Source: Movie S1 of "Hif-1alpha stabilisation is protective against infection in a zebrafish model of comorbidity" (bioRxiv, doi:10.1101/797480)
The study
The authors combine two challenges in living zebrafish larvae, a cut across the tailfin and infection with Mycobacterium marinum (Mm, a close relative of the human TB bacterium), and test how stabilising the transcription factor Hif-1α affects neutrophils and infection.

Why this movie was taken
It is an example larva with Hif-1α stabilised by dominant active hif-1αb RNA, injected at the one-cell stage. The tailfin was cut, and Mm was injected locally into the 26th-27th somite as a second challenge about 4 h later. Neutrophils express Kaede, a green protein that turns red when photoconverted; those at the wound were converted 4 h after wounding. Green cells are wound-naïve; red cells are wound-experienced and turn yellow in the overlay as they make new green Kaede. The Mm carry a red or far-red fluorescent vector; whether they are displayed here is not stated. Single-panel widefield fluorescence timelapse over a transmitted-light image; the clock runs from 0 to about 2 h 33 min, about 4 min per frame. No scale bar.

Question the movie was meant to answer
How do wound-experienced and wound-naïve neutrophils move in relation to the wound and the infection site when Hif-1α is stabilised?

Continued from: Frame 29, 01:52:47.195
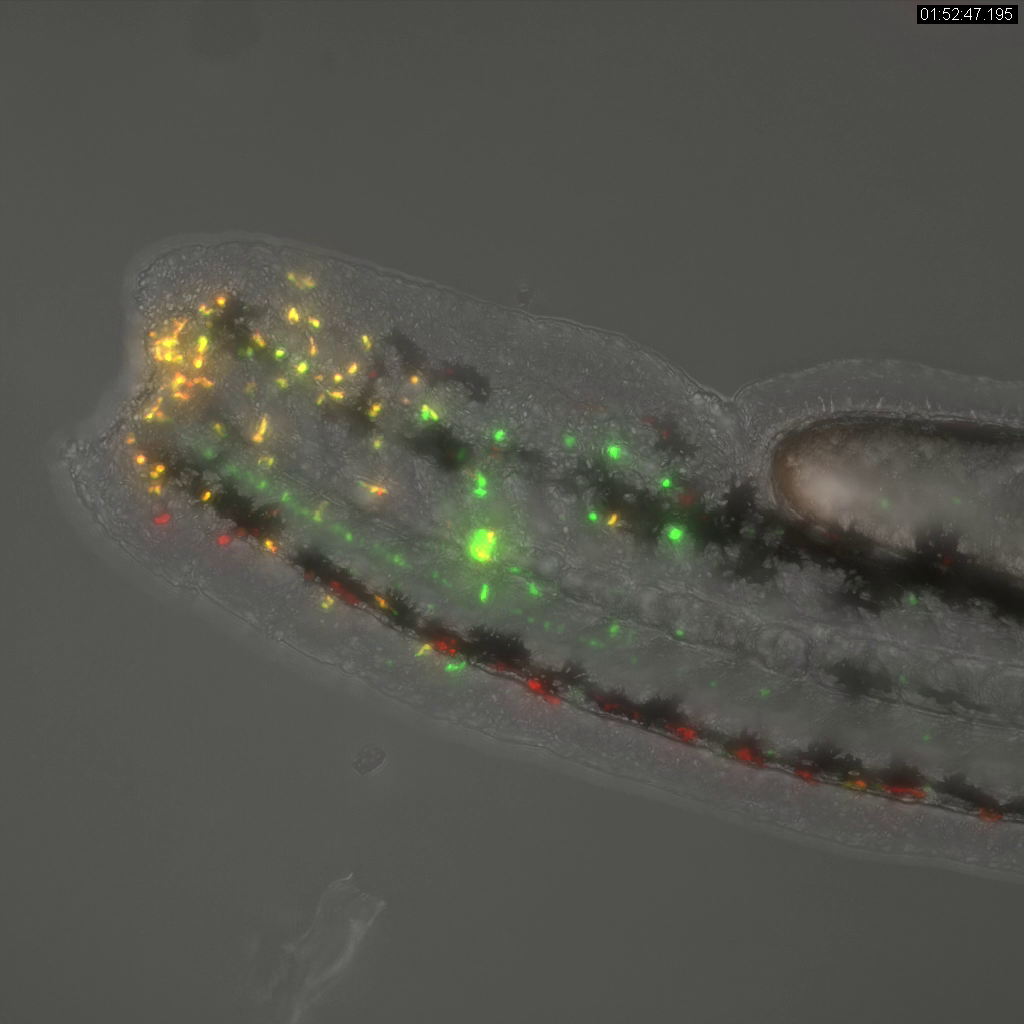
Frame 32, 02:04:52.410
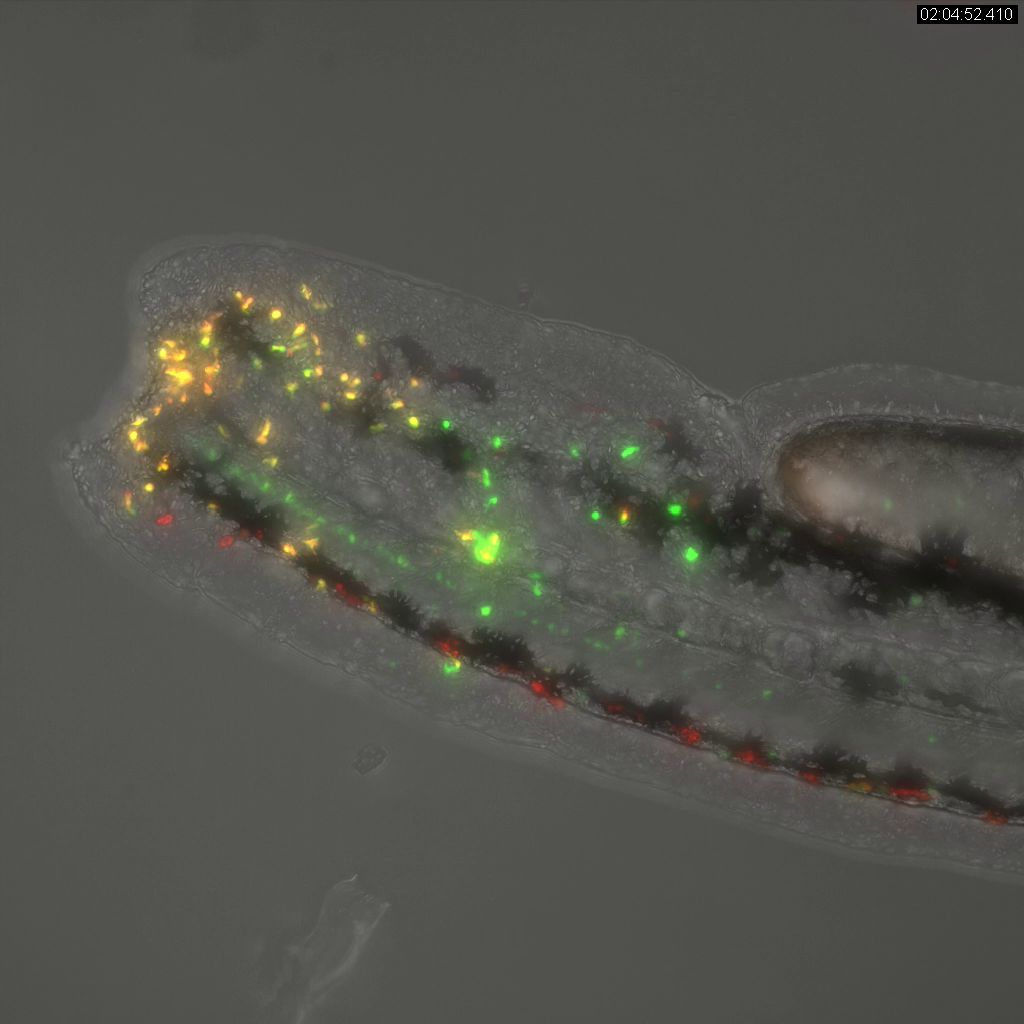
The wound-experienced neutrophil has now made a third approach to the infection site. Starting from its turning place partway along the trunk, it stretches into a thin, polarised form, crawls steadily vent-ward over about 12 minutes, and by about 125 minutes has shortened and branched against the cluster's wound-facing side. No similar cell remains where it started. Its dimmer neighbour had already gone, and this cell can be followed without a break since it last left the cluster, so it is the same visitor. One responsive cell is therefore shuttling between the infection and a point partway towards the wound. The infection signal is evidently still attractive; whether it holds the cell this time is unknown.

On the cluster's ventral side, elongated naïve signal resolves into separate spots, one nearer the core. The naïve cell that left dorsally rounds up and edges farther away.

Along the dorsal pigment, the vent-ward wound-experienced cell reaches the naïve one and the two overlap, perhaps pausing in contact. Others creep vent-ward along the same stripe, but most stay near the cut.

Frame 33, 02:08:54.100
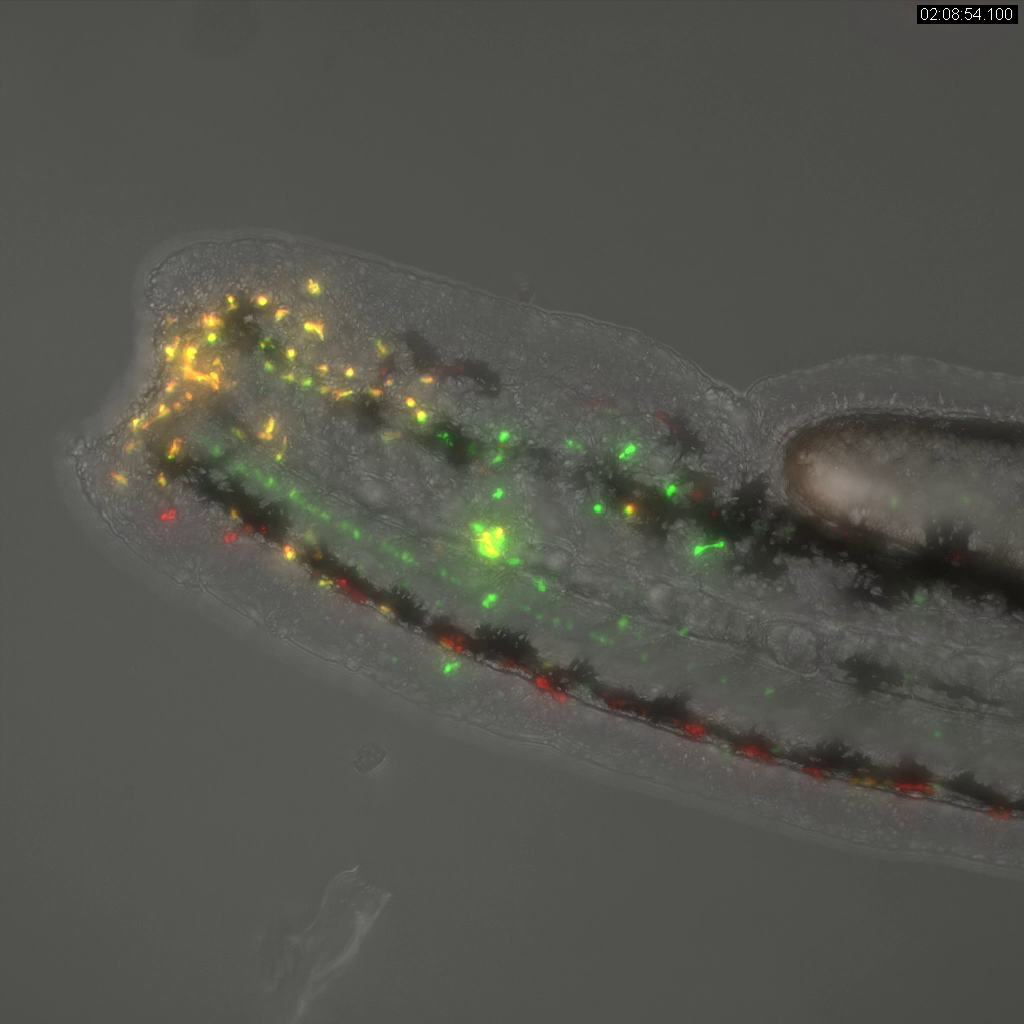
The wound-experienced neutrophil making the third approach now appears to have pushed into the infection-site cluster instead of only touching its edge. Its branched body no longer projects from the wound-facing side, no matching cell has reappeared in the nearby trunk, and dual signal now fills more of the cluster's core. That fits continued attraction to bacterial products or to signals from the naïve cells already there. In widefield it could equally lie above or below them, and whether it stays is unknown.

Naïve neutrophils remain independently motile. On the ventral side, the nearer spot holds its place while the elongated one shifts back towards the haematopoietic region, so not every cell there is joining. The naïve cell that left dorsally loses its rounded shape but barely moves. Vent-ward, a rounded naïve cell stretches into a thin, polarised form, resuming migration.

Beside the dorsal pigment, the naïve cell is now seen without dual signal, so the earlier contact was brief or only overlap with pigment autofluorescence. Most wound-experienced cells still shuffle near the cut.

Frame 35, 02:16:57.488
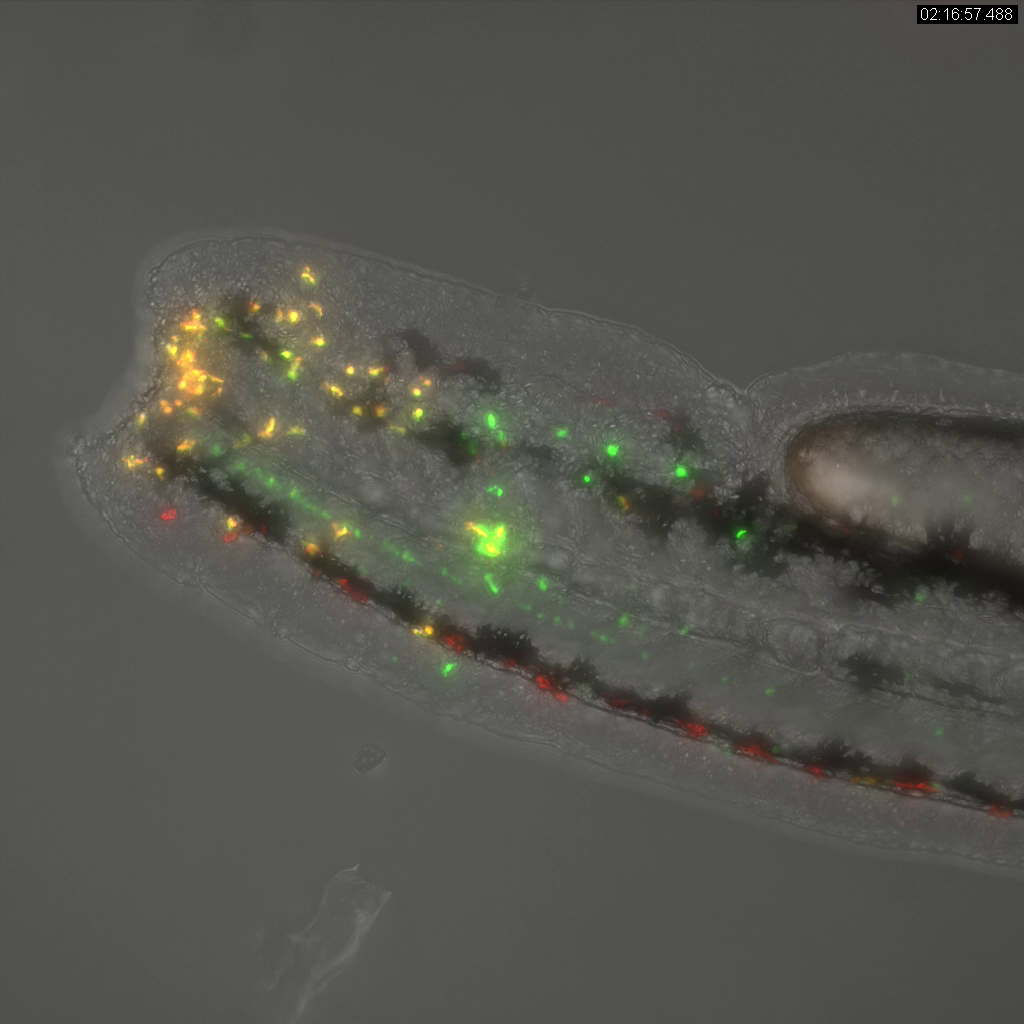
The third wound-experienced visit has probably lasted at least 12 minutes and may now be starting to end. Dual signal still fills the cluster's core at about 133 minutes. By 137 a converted-Kaede-rich process projects from its wound-facing, ventral edge, while the core looks more purely naïve. The cell is probably repolarising outward but hasn't detached, and a new arrival cannot be excluded.

Other wound-experienced cells are advancing from the wound on the dorsal side. One, probably a cell that had been creeping along the trunk side of the pigment stripe, is clear again at about 133 minutes, then stretches and shifts deeper into the trunk; whether it senses the infection is unclear. Farther vent-ward, a dual-signal pair brightens along the stripe, perhaps cells emerging from under the pigment. Most still crowd the cut.

The naïve cell that left the cluster dorsally elongates back towards it, so its departure was probably local searching. The vent-ward polarised naïve cell rounds up and travels farther away.

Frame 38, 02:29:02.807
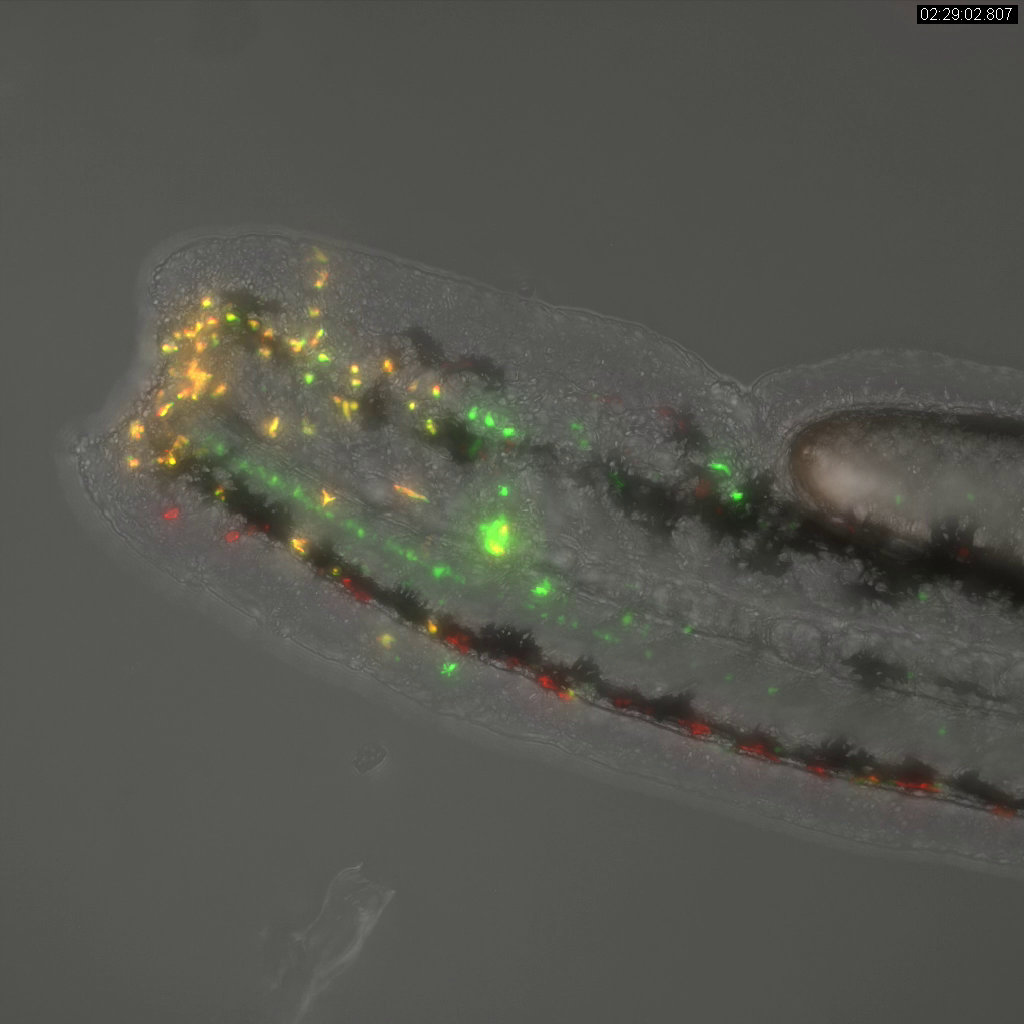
The third visit to the infection site ends as the others did. The wound-experienced neutrophil has pulled clear of the cluster by about 141 minutes and keeps crawling wound-ward, ending stretched out in the trunk at 149. Contact lasted roughly 12-16 minutes, and the cluster's dual-signal spot remains in its absence. The same Kaede ratio and the same path back as after earlier visits point to one cell, so stabilised Hif-1α has not prevented it from cycling between attraction and release. Waning receptor sensitivity or competing wound cues could drive that cycle.

Naïve cells keep rearranging around the intact core. The one dorsal to the cluster stretches and crawls vent-ward, then rounds up against a naïve-type spot that has not moved all movie, so its apparent return did not last. A second naïve cell appears wound-ward, origin unseen.

Of the dorsal dual-signal pair, one cell leaves the pigment stripe for the dorsal fin and drifts wound-ward while the other stays, so leaving the wound is not a steady outward migration. The wound-experienced cell deeper in the trunk branches without nearing the infection, and most still occupy the cut and adjoining fin.

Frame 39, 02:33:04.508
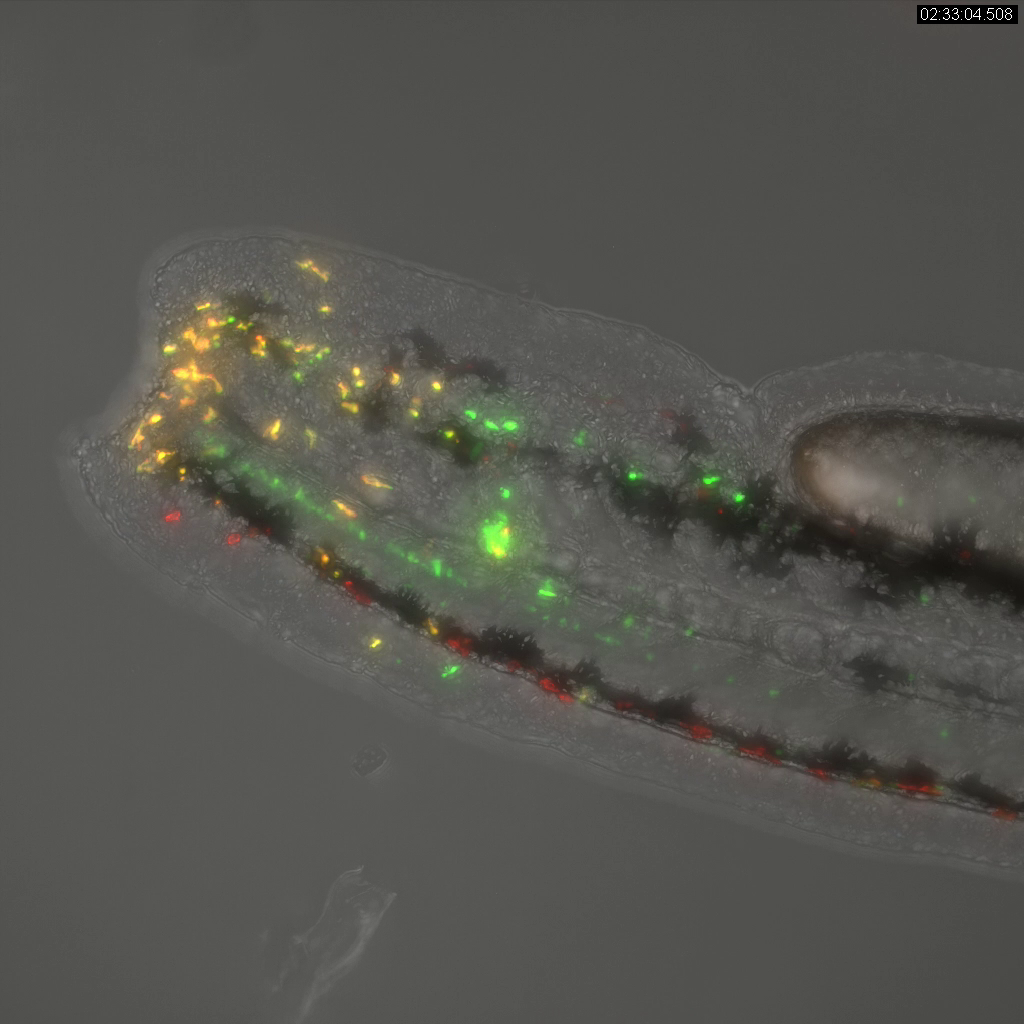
The wound-experienced visitor keeps crawling wound-ward from the infection site, still stretched out, and is back where it turned round after its two earlier visits, while the branched wound-experienced cell in the trunk becomes elongated and moves a short way vent-ward. Their opposing paths make a single dominant guidance cue unlikely; local searching, or different sensitivity to wound and infection signals, would fit better. Two other wound-experienced neutrophils advance vent-ward, one along the dorsal pigment and one apparently along the ventral pigment, consistent with reverse migration that bypasses the infection.

The naïve cluster and its dual-signal spot persist, and a bright naïve cell appears vent-ward near the ventral pigment, perhaps emerging from beneath it. Most wound-experienced cells change shape but remain near the cut.

Over the movie, then, infection holds a mainly naïve core, while one wound-experienced cell shuttles, making three brief visits and withdrawing each time about a third of the way towards the cut. Wound experience therefore does not abolish responsiveness to infection here, but without a control larva, Hif-1α's contribution cannot be judged.

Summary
Neutrophils leave the ventral haematopoietic tissue and crawl towards damage and microbial cues. In other studies, stabilised Hif-1α slows their departure from wounds (PMC3868520). At the start, wound-experienced cells already crowd the cut, while a mainly wound-naïve cluster occupies the probable Mm injection site in the trunk.

The cluster's core persists throughout while naïve cells exchange at its margin: cells join by about 8 and 52 minutes and probably by 109. The one that arrived by 8 minutes holds the dorsal edge for about 100 minutes, then leaves. Most wound-experienced cells stay near the cut, shuffling and changing shape.

One wound-experienced cell, already in the trunk at the start, shuttles. It contacts the infection by about 28, 84 and 125 minutes and has left by 48, 96 and 141, each visit lasting roughly 10-20 minutes. After each it withdraws to the same part of the trunk, about a third of the way back to the cut; twice it turned round there, and it is there again at the end. Other wound-experienced cells move vent-ward through the fin, trunk or along the dorsal pigment, consistent with reverse migration that bypasses the infection. Competing cues, desensitisation or local searching could explain these varied paths.

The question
The movie answers this partly. Wound-naïve neutrophils form the sustained gathering at the infection, though some wander past or away, and none was seen to shuttle. Wound-experienced neutrophils mostly remain at the wound: about two-thirds of the converted signal outside the cluster stays close to the cut throughout. One moves repeatedly between the infection and the trunk on its wound side, without re-entering the wound. Most-stay behaviour is clear in the frames at 0, 60, 101, 129 and 153 minutes; the visits are clearest at 28-48, 80-100 and 117-149 minutes.

Recruitment before the clock starts is unseen, gaps of 4 minutes and overlapping cells leave many other identities uncertain, and widefield cannot prove entry into the cluster. With one larva and no control, the movie cannot show what Hif-1α stabilisation changes. Reverse-migrated neutrophils without this treatment also responded normally to a second insult in other work (PMC4661044).

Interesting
1. One wound-experienced neutrophil visits the infection three times and withdraws. Cycles of receptor desensitisation and recovery, or a balance point between wound and infection cues, could cause this. The visits are clear, and one returning cell is well supported: its ratio of converted to new Kaede stays above that of its dimmer neighbour, which never moves until about 84 minutes and then leaves in another direction. The cause is unproven. Photoconverting a single cell in an unconverted larva, imaging faster in 3D and comparing chemokine-receptor mutants would test it.

2. A dual-signal spot persists in the cluster between visits. It could be a retained wound-experienced neutrophil, or naïve cells holding or overlapping red-labelled Mm. Persistence is fairly certain, identity is not. Spectrally separate Mm, confocal sections and a larva without photoconversion would distinguish these.

3. A faint row of naïve-type spots runs along the trunk dorsal to the cluster, and its wound-side part roughly doubles in contrast. The spots hold their places for over two hours while nearby neutrophils crawl, so they are probably not migrating neutrophils; Kaede expressed in another tissue, perhaps the spinal cord, or autofluorescence is likelier. Focus drift could explain the brightening. Optical sections with a second neutrophil marker, and Kaede-negative siblings, would test it.

